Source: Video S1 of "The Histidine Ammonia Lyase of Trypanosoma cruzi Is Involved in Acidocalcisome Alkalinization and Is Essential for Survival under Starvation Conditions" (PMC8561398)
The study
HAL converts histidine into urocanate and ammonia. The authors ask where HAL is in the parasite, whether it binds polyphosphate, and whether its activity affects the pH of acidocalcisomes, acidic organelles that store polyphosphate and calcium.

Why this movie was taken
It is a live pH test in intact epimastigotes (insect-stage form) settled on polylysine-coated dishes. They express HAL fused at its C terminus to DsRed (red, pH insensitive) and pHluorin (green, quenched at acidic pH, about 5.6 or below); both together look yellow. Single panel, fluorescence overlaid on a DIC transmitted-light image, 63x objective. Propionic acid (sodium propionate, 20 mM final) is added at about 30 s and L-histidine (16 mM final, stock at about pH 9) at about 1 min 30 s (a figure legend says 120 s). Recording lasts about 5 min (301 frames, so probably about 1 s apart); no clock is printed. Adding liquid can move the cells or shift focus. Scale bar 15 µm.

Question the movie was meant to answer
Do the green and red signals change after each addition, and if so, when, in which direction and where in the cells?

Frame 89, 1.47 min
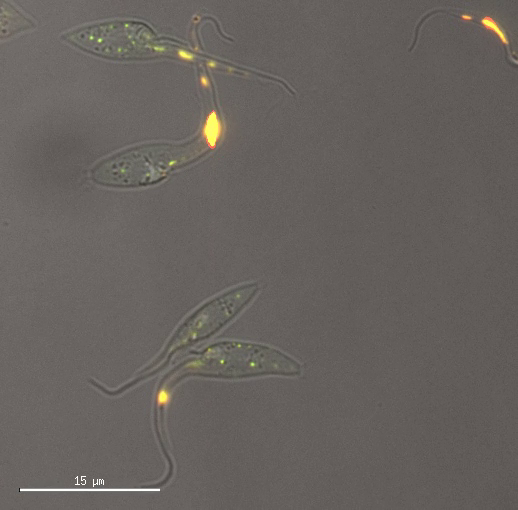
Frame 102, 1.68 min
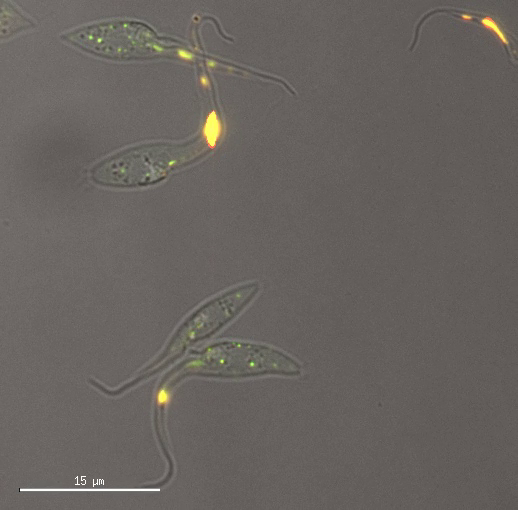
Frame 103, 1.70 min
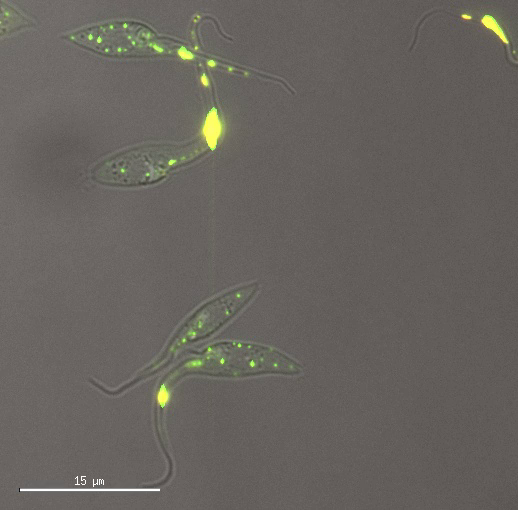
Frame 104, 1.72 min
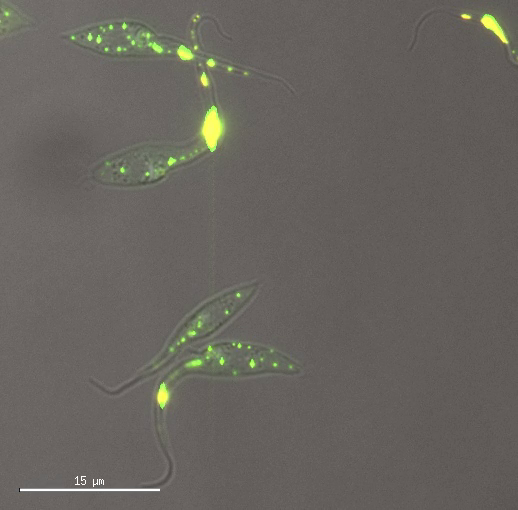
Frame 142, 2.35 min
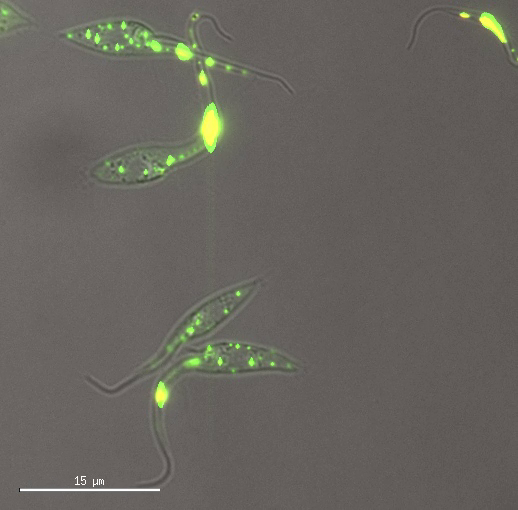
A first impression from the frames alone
The alkaline step is almost as fast as the acid step, and it starts before the image shows the addition disturbance. Seen: pHluorin roughly doubles at every site between frames 102 and 103, after gaining only a few percent in the preceding ten seconds. The transmitted-light outlines lose contrast only at frame 104. Inference: histidine uptake, arrival at HAL and release of enough ammonia to offset about 20 mM weak acid would all have to fit within about a second in acid-loaded cells. Raising the external pH, which pulls propionic acid back out, or trace free ammonia in the stock is a simpler explanation for the fast part. Any HAL contribution is more likely in the slower rise to about 2.0 min.

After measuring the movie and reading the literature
Histidine's "enzyme" pH jump is suspiciously fast
When alkaline histidine is added to acid-loaded parasites, the pH sensor brightens at every measured spot within a few seconds, so quickly that the added solution's own pH, which was never tested in the live cells shown, may cause much of the jump instead of the enzyme.

What causes the jump is untested: no movie adds pH-matched histidine, a pH 9 vehicle, or histidine to cells lacking HAL, and outside pH was not recorded.

What is seen: on adding histidine, the pH sensor about doubles between frames 102 and 103 at 49 of 49 low-saturation sites (median 2.16), in one movie of about six cells. Cells shift by no more than 0.05 pixel. Sites complete about 42%, 72% and 89% of the rise by frames 103, 104 and 107; the curve splits into an unresolved fast part and a slower one of about six frames.

Two details of the first report fail. The addition is visible first: at frame 102 transmitted light brightens and outlines sharpen at 5 of 5 places, while green is flat. And the clock is about 2 s per frame: Fig 4D's three landmarks and Fig 4C's still-acid 01:49 panel fit that, not 1 s. The half-rise is about 2-4 s, not under a second.

The doubt about mechanism survives, weakened. The stock was at pH about 9. Flagellar and anterior deposits lead body granules in the acid and the alkaline step (17 v 32 sites, rho 0.62), as surface-limited exchange predicts. But the sites come from few cells, about four may be misclassed, liquid arrival differs across the field, and histidine uptake could also favour thin structures. In Movie S3 glutamate raises green in 17 of 17 regions with red nearly flat, though the text reports no change. That rise is only 13-20% of histidine's and slower, which favours a histidine-specific part. NH4Cl rises abruptly in S2, whose timing is unreliable, but slowly in S4. In permeabilised cells and isolated organelles histidine acts over about 100 s.

Enzyme capacity does not exclude HAL: lysate activity converts to about 1 mM per second under an assumed protein density. Uptake may be the limit; the alanine rate converts to about 0.04 mM per second, but histidine's rate was not found. The authors mention a vehicle record without a live trace.

I put alkaline-stock exchange as the main cause of the fast phase at about 60%, HAL alone at about 22%. The nearest known result is the source paper itself, which plots the step in Fig 4D. What is left is its two-phase timing, its flagellum-first order in this movie and the small glutamate response. The chemistry is ordinary; the interest is a missing control.

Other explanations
1. HAL deamination makes the whole jump (authors' reading), about 22%. For: glutamate gives far less; HAL capacity is high; isolated organelles respond to histidine, not vehicle. Against: uptake limit by analogy; ~100 s kinetics in Fig 3. Glutamate was not stated to be at pH 9, so it is not a pH-matched control.
2. Free ammonia in the stock, about 8%. For: mimics NH4Cl. Against: never measured; S4 NH4Cl is slow.
3. Propionate dilution or stirring of an unstirred layer, about 7%. For: would explain the small glutamate response (17 of 17 regions). Against: cannot by itself overshoot the baseline.
4. Focus or display artefact for most of the rise, about 3%. For: contrast changes at 102-104, red up 20%. Against: shift at most 0.05 px, 49 of 49 sites rise, green stays up, and the published green/red ratio also steps up.

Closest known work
Nearest: PMC8561398 (source; opened). It already plots the step in Fig 4D and credits HAL. Left as new: frame-level two-phase timing, flagellum-first order in both steps, and the small S3 glutamate rise; not a new mechanism.
PMC12203737 (passages opened): HAL-null T. cruzi, HAL optimum pH 8-10, histidine transporter prefers slightly acidic pH; no live pH test in the passages read.
PMC6052336 (passages opened): alanine uptake, used as proxy; not histidine.
PMC6027508 (passages opened): lists one histidine transport system (Barison 2016, not available); no rate found.
PMC6974456 (opened): no passage matched propionate, NH4Cl, pHluorin or external pH.
PMC3685010, PMC7349538 (search openings only): weak acids or low outside pH shift pHluorin in bacteria and yeast. Fast weak-acid/base exchange is established knowledge.

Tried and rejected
Box regions in a check were misplaced by the sheet header (several gave zero); not used, replaced by detected sites. Drift rejected. 'Green precedes disturbance' rejected. 1 s per frame rejected. 'HAL too slow' as a general argument rejected: lysate activity is high. S2 timing rejected: 439 near-duplicate steps, irregular repeats. Flagellum-first order was not tested in S2-S4. My first draft said four of five places gained contrast at 102; the output shows five of five.

